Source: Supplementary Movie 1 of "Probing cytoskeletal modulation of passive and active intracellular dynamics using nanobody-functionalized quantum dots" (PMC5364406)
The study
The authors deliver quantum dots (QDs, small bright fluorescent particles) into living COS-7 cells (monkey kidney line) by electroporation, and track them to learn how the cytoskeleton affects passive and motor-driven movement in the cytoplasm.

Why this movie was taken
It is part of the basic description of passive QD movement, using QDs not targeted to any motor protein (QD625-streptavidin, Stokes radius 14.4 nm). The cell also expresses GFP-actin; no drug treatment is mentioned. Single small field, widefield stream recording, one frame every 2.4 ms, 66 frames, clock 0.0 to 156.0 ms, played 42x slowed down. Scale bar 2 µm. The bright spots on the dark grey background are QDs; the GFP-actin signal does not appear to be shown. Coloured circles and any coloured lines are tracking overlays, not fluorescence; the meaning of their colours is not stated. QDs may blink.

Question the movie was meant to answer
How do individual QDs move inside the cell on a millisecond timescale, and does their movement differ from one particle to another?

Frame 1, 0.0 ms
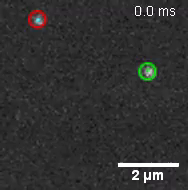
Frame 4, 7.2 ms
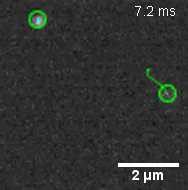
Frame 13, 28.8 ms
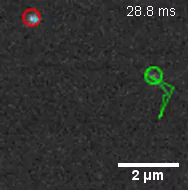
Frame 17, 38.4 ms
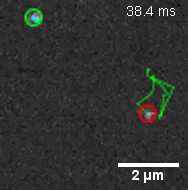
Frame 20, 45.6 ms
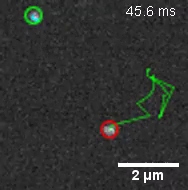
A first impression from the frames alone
The mobile QD stays in focus far longer than free three-dimensional diffusion should allow. Frames: the mobile track is detected in almost every frame for about 154 ms, with losses at 21.6 and 132.0 ms and at the end, and some dim stretches between. Established theory: at D near 18 µm²/s, a particle starting in mid-focus leaves a ±0.5 µm slab in about 7 ms on average. Even for a generous ±1 µm slab, the chance of staying inside for 154 ms is only about 0.1%. The notes used defocus to explain dim frames but did not ask why the probe kept coming back. Inference: either the cell is thin here, such as a flat lamella whose two membranes keep the QD near focus, or the track joins several QDs that each crossed the focal plane. A thin layer would make this nearly two-dimensional diffusion and would give a physical reason for the long track. Authors may also have chosen this field because the track was long.

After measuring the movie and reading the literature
A fast quantum dot stays visible unusually long
In one movie a track of a quantum dot wandering almost as fast as in water lasts about 154 ms; a thin cell edge is the simplest reason, but the cell's thickness was not measured and a few implausibly long jumps mean the track may join more than one dot.

Two things the claim needs are missing. Cell thickness and 3D position cannot be measured from this file. And the track fails a strict check that it is one particle: 3 of its 60 one-frame steps exceed 0.9 µm, where Brownian motion predicts 0.05-1.1 for D 12-21. Cut at those steps, its longest piece is 55 ms, not 154 ms.

The plain observation does hold. In this one field the mobile quantum dot (QD) is circled in 63 of the first 65 frames, with single-frame losses at 21.6 and 132.0 ms, and a real spot lies beneath in 61. D is 21 µm²/s, or 12-16 when large steps are down-weighted. The final loss beside the frame edge is uninformative.

Is that too long? The quoted 0.1% is right for its assumptions (0.14%), but it counts a particle as lost at first contact with a hard ±1 µm limit. Published work says this overestimates loss because particles return. With blur, gradual defocus, a lower membrane and one-frame gaps, a QD in a thick cell focused near that membrane survives 65 frames in 7-51% of simulations, and 0.3-18% with mid-height focus. A layer of 1.5 µm or less gives 99-100% if focused at its middle, but 10-16% off-centre under sharper optics. So length favours a thin layer without requiring one, and the authors picked this example from 167 fast tracks.

Brightness has almost no frame-to-frame memory (0.06; slow QD 0.76), as expected when height is re-randomised in a layer near 1 µm. Against this, surviving thick-cell tracks overlap that value, brightness varies more than the thin-layer simulation (0.53 against 0.34-0.42), and Movie 2 gives 0.37.

Stitching is more likely than I first judged. Off-circle signal appears at frames 49 and 52, and tracks were corrected by hand. Twin circles in three of three separated cases sit where the track goes next, which fits motion around the exposure or a handover. No second QD persists elsewhere. Movie 2 repeats the long track, 75 of 76 frames, with the same kind of over-long steps; its longest uncut piece is 130 ms.

The paper supplies much of the answer: lamella recordings, thin edges in side view, this whole trajectory, and a two-dimensional analysis. Defocalization and long tracks under confinement are established. I put a thin lamella at about 50%, thick cell with selection 25%, and stitching as main cause 20%. It is an ordinary result.

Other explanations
(1) Ordinary 3D diffusion in a thicker cell with re-entry, generous detection depth and a selected example (about 25%). FOR: 0.1% is right for a hard ±1 µm limit with loss at first contact (0.14% at D 18), but it is 2.9% at D 10 and 6% for ±1.5 µm at D 18. With gradual defocus, a reflecting membrane and one-frame gaps, survival in 3-5 µm or unbounded depth is 7-51% for focus 0.5-0.8 µm above the membrane and 0.3-18% for mid-height focus. The authors had 167 fast tracks in Fig. 1f and chose this one to show. AGAINST: under strict loss, a 2 µm depth gives 1.4-3.1 such tracks in 167 at D 10-12 but 0.07 at D 20; brightness memory in such tracks is usually higher. (2) Stitching: at least one swap or misassignment about 40%; swaps being the main reason for the length about 20%. FOR: three over-long steps, off-circle signal at frames 49 and 52, twin circles, TrackMate linking with manual correction, and the paper's fast-QD density of 0.055-0.11 per µm². AGAINST: no second QD persists away from the track, and one-frame losses require a replacement at the right place and time. Blurred centroids could also make long steps. (3) Blinking: explains single missing frames at most; the paper reports suppressed blinking in cells. (4) QD sliding on a membrane: disfavoured by D near the in-water value of about 16, measured at 20 °C.

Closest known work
Nearest: PMC5809147, Spot-On (opened passages): fast molecules leave focus and give short tracks; it gives the absorbing-boundary formula and says this overestimates loss because particles re-enter, which corrects the first reader's calculation. It treats nuclear proteins with a 0.7 µm axial range. PMC9451534 (opened passages): same defocalization problem; contrasts thin bacteria that fit in the focal volume with mammalian cells 5-10 µm or deeper; no thin lamella in the passages read. PMC11501659 (opened passages): 50 nm particles in a 4 µm capillary with 10 µm depth of field give 65,000-frame tracks; same principle, not a cell. PMC5364406 (opened; source): same trajectory, lamella, two-dimensional analysis, no focal residence. PMC5940692 (abstract only): QD tracking in cells, different question. Left as new: only the application of this known effect to one QD track in a COS-7 lamella, with thickness inferred.

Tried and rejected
Brightness autocorrelation as a thickness gauge: 0.06 in Movie 1 but 0.37 in Movie 2 (-0.03, 0.71, 0.34 in parts), so not decisive. Search for a persistent second QD: most off-track hits were at the text border or near threshold, but a recheck found off-circle signal of 5.7 and 4.2 SD at frames 49 and 52, 7.7 SD at frame 8 and 5.7 SD at frame 59 close to the track, so my first statement that nothing was there was too strong. Removing frame 50 leaves D unchanged at 21. D rises to about 28-34 at longer lags; with one track I do not read this as directed motion. Search for a measured COS-7 lamella thickness found none.

